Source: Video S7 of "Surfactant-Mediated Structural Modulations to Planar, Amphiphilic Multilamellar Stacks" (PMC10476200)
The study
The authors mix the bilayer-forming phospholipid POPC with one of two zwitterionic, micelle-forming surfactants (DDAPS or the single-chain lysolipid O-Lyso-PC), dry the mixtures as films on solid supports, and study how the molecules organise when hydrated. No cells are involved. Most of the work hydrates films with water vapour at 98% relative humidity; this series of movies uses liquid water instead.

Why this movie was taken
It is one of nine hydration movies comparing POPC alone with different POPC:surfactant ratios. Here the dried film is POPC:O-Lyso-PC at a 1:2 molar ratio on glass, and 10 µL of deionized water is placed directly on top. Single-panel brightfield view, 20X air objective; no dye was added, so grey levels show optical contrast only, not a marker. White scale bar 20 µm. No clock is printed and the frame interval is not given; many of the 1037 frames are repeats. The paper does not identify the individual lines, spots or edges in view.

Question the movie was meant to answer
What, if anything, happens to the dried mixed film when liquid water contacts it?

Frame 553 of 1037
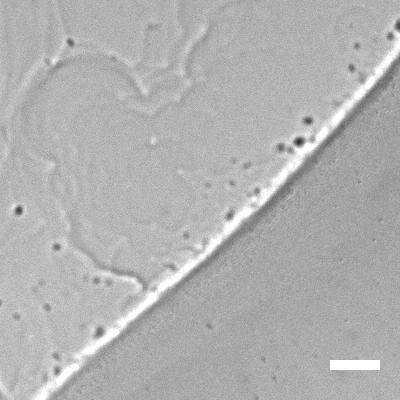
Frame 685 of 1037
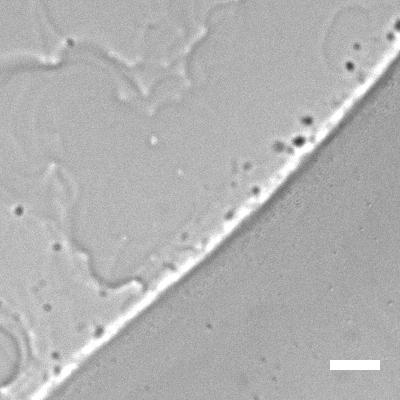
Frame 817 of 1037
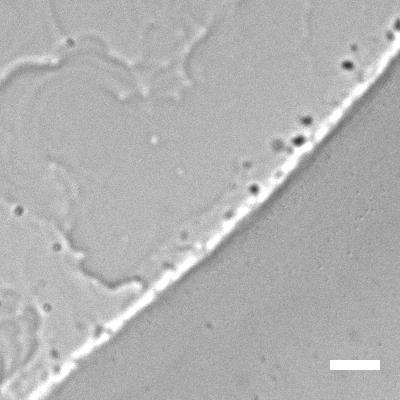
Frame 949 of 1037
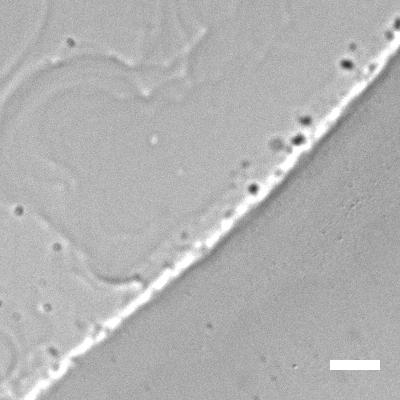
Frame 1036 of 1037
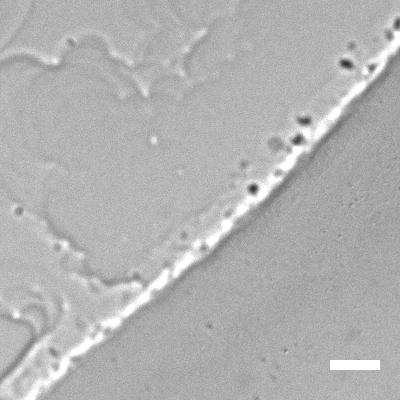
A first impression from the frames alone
Steps switch together between smooth fanned arcs and heavy cusped scallops, so step shape may record direction of motion. Seen: steps are heavy and scalloped around frames 685, 817–858 and 1036, but paler, smoother and split into fine parallel lines around 710, 769–799 and 917–949. The notes tie smoothing to retreat of the large domain, and a shared smooth-to-jagged change to the last frames. Inference: advancing steps bunch against pinning sites, whereas retreating steps release and separate into single or few-layer steps. This would be contact-line-like hysteresis of lamellar edges. A reversible change in step number or in lateral tension would also fit.

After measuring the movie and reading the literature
Lipid film steps grip and release specks together
In one film beside a water drop, the layer edges repeatedly and together switched between strong scalloped lines hooked on fixed specks and paler, smoother arcs; how far the edges were displaced described the look better than their direction of motion in pooled data, but not at every site.

A dried POPC:O-Lyso-PC film is a stack of layers whose edges appear as thin lines. Beside the water drop these lines change together, as the first reader said. All six times the reader named show the stated look. At one edge, contrast was 21-27 grey levels in six strong windows and 6-14 in four pale ones. Four regions move together (r 0.61-0.90). The drop edge keeps its contrast, so focus is unlikely.

The shape suggests pinning. Cusps sit on fixed specks and the arcs between them bow and relax. The count is modest: one measured arc was bowed in 3 of 6 strong windows and slack in 3 of 3 pale ones. Roughness itself was not measured, and whether lines split into more lines depends on the counting threshold.

Does shape record direction of motion? Not mainly, in pooled data. Contrast follows outward displacement (r 0.81) rather than velocity (r 0.02), in 4 of 4 regions. Near-still steps keep their look, and 3 of 4 tracked edge pieces agree. But the edge at x=30 speaks against this: velocity did better in 2 of 3 single runs, and advance looked stronger than retreat in 3 of 3 position bands, with few retreat samples. Flow-matched bins favour advance in only 7 of 20, yet in 3 of 4 at greatest displacement. A direction effect may therefore sit on top of displacement.

The cause is untested. One event hints at vapour: before liquid crosses the first field, still steps leave their scalloped lines together and fan, while blobs grow beside dark bodies. No humidity was recorded; draughts, temperature and tension remain open.

The switching repeats in 0 of 5 movies opened, and in 0 of the 2 with the same geometry. There, steps also move together, in the 1:3 film by similar distances, but mostly one way and with less contrast change. The claim covers one film.

The source paper uses these movies to show dissolution in bulk water. Its one figure of liquid contact, S3, shows still images of the 1:1 mixtures; no passage read describes moving steps. The nearest paper opened, on free-standing lyotropic films, already has mobile steps pulled by tension in controlled humidity. What remains new is repeated, shared pin-and-release on specks in a supported film: a modest new case of a known kind. Cycling humidity under interferometry, comparing advance and retreat at equal position, would test it.

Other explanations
1. Direction-dependent, contact-line-like hysteresis (the reader): 0.3 as the main descriptor. For: the x=30 tests, the most displaced bins, and fast releases near 690 and 890. Against: pooled velocity r 0.02, 4 of 4 regions better described by displacement, near-still steps keep their state. The two may coexist.
2. Focus or illumination: 0.03. Against: drop edge constant, arcs move by many pixels. For: one dark body varied loosely with the steps.
3. Tension or meniscus pull as the shared signal: 0.25. Against: drop-edge position correlates only 0.06-0.24 with contrast; one release occurred before contact.
4. Temperature or air draughts as the shared signal: 0.25, not separable from humidity here.
5. Change in layers per step by growth or dissolution: 0.1. Against: the same cusps are re-occupied. Untested by height measurement.
6. Stage drift: excluded as the main cause, about 2 px versus up to 28 px of step travel.

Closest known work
Nearest paper opened: PMC5453227, Physics of free-standing lyotropic films (passages). Same: layered surfactant films in controlled humidity, with steps pulled by a tension jump toward the meniscus. Differs: free-standing, and the passages read have no speck pinning or repeated bunch/fan switching. Left as new: shared, repeated pin-and-release of steps on specks in a supported POPC:O-Lyso-PC film beside a drop.
PMC10476200 (source, opened): static bilayer-multiple steps only.
Seen only as search openings, not opened: PMC4667246 (stick-slip of drop contact lines, simple liquids), PMC9377354 (water vapour moves atomic steps on KBr), PMC10400704 (swelling of stacked bilayers), PMC5102442 (pinning in spreading double bilayers).
Eight searches found no report of this switching; they cover titles and abstracts of open papers only, and older liquid-crystal and wetting literature is poorly covered.

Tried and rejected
Focus as cause: not supported, though one dark body varied loosely with the steps. Argmax edge tracking was noisy and underlies the three single-run tests of; path tracking replaced it. Velocity as main predictor: rejected in pooled data but it survives at x=30. Fixed and relative line counts disagree in the upper-left region, so line number is not used as proof. Drop-edge motion as the shared signal: weak. Linking smoothing to one direction through fringe polarity: scene 1 steps smooth while moving to their bright side, scene 2 steps while moving to their dark side; focus may differ between scenes, so no conclusion, but this does not help a single vapour rule. The stated 'about 346 distinct frames' was not reproduced. Not run: contour roughness, height or interferometry, humidity log. The first draft said nine searches; the count is eight.

